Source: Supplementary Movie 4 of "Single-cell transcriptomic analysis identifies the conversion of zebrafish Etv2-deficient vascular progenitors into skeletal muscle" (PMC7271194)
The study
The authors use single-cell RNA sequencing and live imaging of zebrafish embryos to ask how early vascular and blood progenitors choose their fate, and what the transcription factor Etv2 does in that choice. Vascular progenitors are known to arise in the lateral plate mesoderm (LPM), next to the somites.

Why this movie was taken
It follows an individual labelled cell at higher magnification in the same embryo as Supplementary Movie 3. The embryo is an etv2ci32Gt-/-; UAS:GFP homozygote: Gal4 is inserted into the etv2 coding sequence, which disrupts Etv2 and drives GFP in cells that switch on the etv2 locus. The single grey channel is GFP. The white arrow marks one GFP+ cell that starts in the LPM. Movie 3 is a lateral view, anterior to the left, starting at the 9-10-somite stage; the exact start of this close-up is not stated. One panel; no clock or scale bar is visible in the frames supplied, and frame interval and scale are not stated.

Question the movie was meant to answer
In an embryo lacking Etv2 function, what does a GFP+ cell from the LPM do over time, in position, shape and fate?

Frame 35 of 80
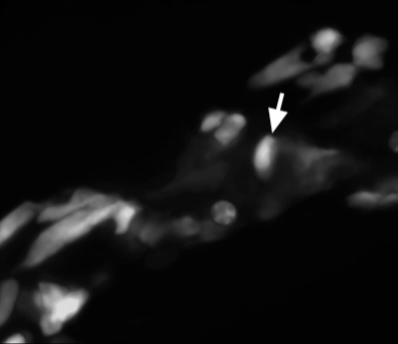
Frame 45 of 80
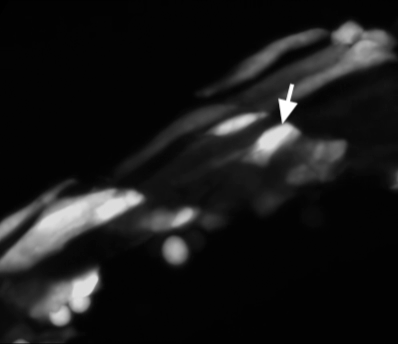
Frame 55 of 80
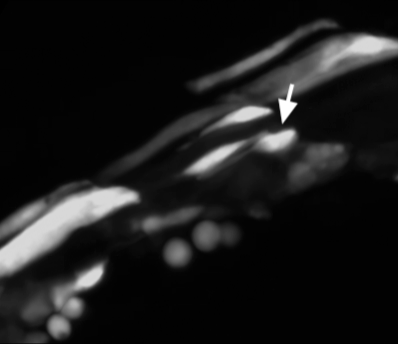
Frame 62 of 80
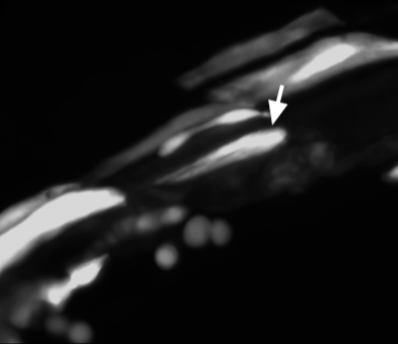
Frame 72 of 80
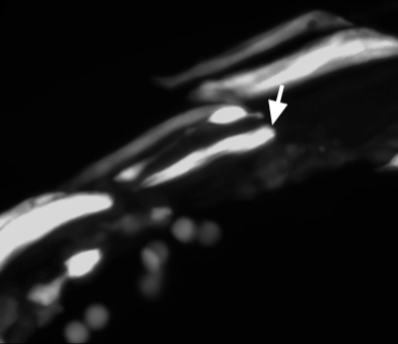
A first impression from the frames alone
Most converting cells seem to elongate in one direction, anteriorly, from a compact posterior end. Seen: the arrowed cell keeps a blunt posterior end from about frame 45 while the strand, the filling and the taper all appear in front. The dim fibre's new length also lies mainly anterior to its former oval, the dorsal spindle at frames 35-39 points anteriorly, and the bright cell at the posterior tip of the anterior bundle lengthens forward at frames 37-45. Known: fast-muscle precursors elongate until they reach somite boundaries, and angioblasts often use intersomitic clefts as routes. Inference: LPM cells may lodge at the posterior border of a somite, anchor there and grow anteriorly. That would make the intersomitic boundary an entry point and a polarity cue for diverted vascular progenitors.

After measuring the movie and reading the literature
Some rerouted vessel cells lengthen forwards into muscle
In two zebrafish embryos lacking Etv2, 6 of the 8 muscle-forming cells or cell groups that could be judged lengthened mainly towards the head, but only one cell clearly kept its rear end still, and this fits the ordinary way fast muscle forms from the back of each body segment.

The question was whether etv2-mutant vascular progenitors that become muscle elongate forwards from a compact posterior end, guided by the somite border. The decisive tests cannot be run: no movie labels somite borders or resident fast-muscle precursors, and nothing perturbs the border.

Of 8 scorable cells or groups in two mutant embryos, 6 lengthen mainly forwards. Most directions were read by eye, some objects contain several cells, and 6 of 8 is not distinguishable from an even split.

The arrowed cell is the best case. From frame 45 to 78 its front advances 117 px and its rear moves 28 px the same way. Neighbouring landmarks drift 19 and 33 px, so the rear is still in the tissue and growth is anterior. Before frame 46 both ends move as it turns oblique. At frames 52-58 the supposed strand is a second bright body with a deep valley; division, fusion, or a bright cell body moving inside one fibre cannot be told apart.

Elsewhere in Movie 4 the dorsal spindle grows mostly forwards but has two pointed ends. The dim fibre lengthens at both ends, more in front, and dims abruptly. A bright dorsal cell that the first reader did not list is bipolar. The bundle-tip cell cannot be scored. A blunt, fixed rear end is therefore shown in only 1 of 4.

In Movie 5, a separate mutant recording, clusters B and C and the upper right group extend mainly forwards and one spindle extends at both ends. Drift correction there is weak. Movie 3 is the same embryo.

The likely explanation is ordinary. The paper places GFP+ myod+ cells at the posterior edge of somites, in heterozygotes, and reports the fibres as fast muscle. In normal fish, posterior somite cells become fast fibres, the most posterior and medial elongating first, by extending and filling protrusions until both borders are reached. A cell beside the rear border may grow forwards simply because that is where the room is. This is inference.

The source describes entry into the somite and elongation; no direction was found in the passages and figures read. Supplementary Figs. 10 and 13 and Fig. 3 were not opened as pictures. What is left as new is small: mainly anterior lengthening in 6 of 8 mutant objects. Anchoring and border polarity remain untested. A border label with end-by-end tracking beside resident precursors would decide it.

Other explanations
1. The boundary actively polarises diverted cells, beyond geometry: about 8%. For: blunt, tissue-fixed posterior end in 1 of 4 scorable Movie 4 cells. Against: pointed or bipolar cells, a two-ended spindle in Movie 5. The needed perturbation cannot be run here.
2. Apparent one-sided growth is partly a second cell joining or being filled, by division or fusion: about 35% as a contributing process for the arrowed cell (not exclusive). For: two bodies with a deep valley at f52-56, rejoined by f60; abrupt dimming and lengthening of the dim fibre. Against: summed GFP does not step down, a projection can superimpose cells, and mononucleate elongation normally comes first. A bright cell body moving within one fibre is also possible.
3. Tissue drift alone: rejected for the arrowed cell after f46; drift -19 to -33 px against -117 px at the anterior end. Not excluded as strongly in Movie 5.
4. No real directional bias, small-sample chance: about 20%; 6 of 8 objects is not distinguishable from an even split, and cells within an embryo are not independent.

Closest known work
Nearest opened: PMC6632013 (review, passages): the posterior somite compartment makes fast fibres, the most posterior and medial cells elongate first, anterior cells follow in a wave; precursors move medially and anteriorly in whole-somite rotation. Same position and fate; differs in that the cells are resident somite cells, not LPM-derived.
PMC7271194 (source, passages opened): posterior-edge myod+ GFP+ cells and elongation into fast muscle; no direction found.
PMC2543113 (passages opened): protrusion extension and filling until both borders are reached; one wild-type cell is described eventually reaching the anterior boundary. Same mode; no LPM origin and no directional bias scored in the passages read.
PMC8863375 (not opened): somite shape change needed for angioblast migration.
PMC3708712 (not opened): the reverse conversion, fast muscle to endothelium by Etv2.
LEFT AS NEW: only the mainly anterior lengthening of GFP+ cells in etv2 mutants, 6 of 8 objects in 2 embryos.

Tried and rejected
Fixed-line kymographs: discarded as numbers because the lines crossed neighbouring cells as tissue drifted. Whole-frame registration: used only to find jumps; local landmarks replaced it. Automatic ends in Movie 5: usable for cluster B only (t18-23 anterior 385 to 350, posterior 448 to 477, while cluster C's posterior edge moved +34; t22-45 anterior 348 to 317, posterior 472 to 460). C, A and the spindle merged with neighbours, so C and the spindle were read by eye and A was left unscored. Division, fusion or cell-body movement at f52-58 could not be separated by summed GFP. A resident-precursor control and somite borders could not be measured in any movie.

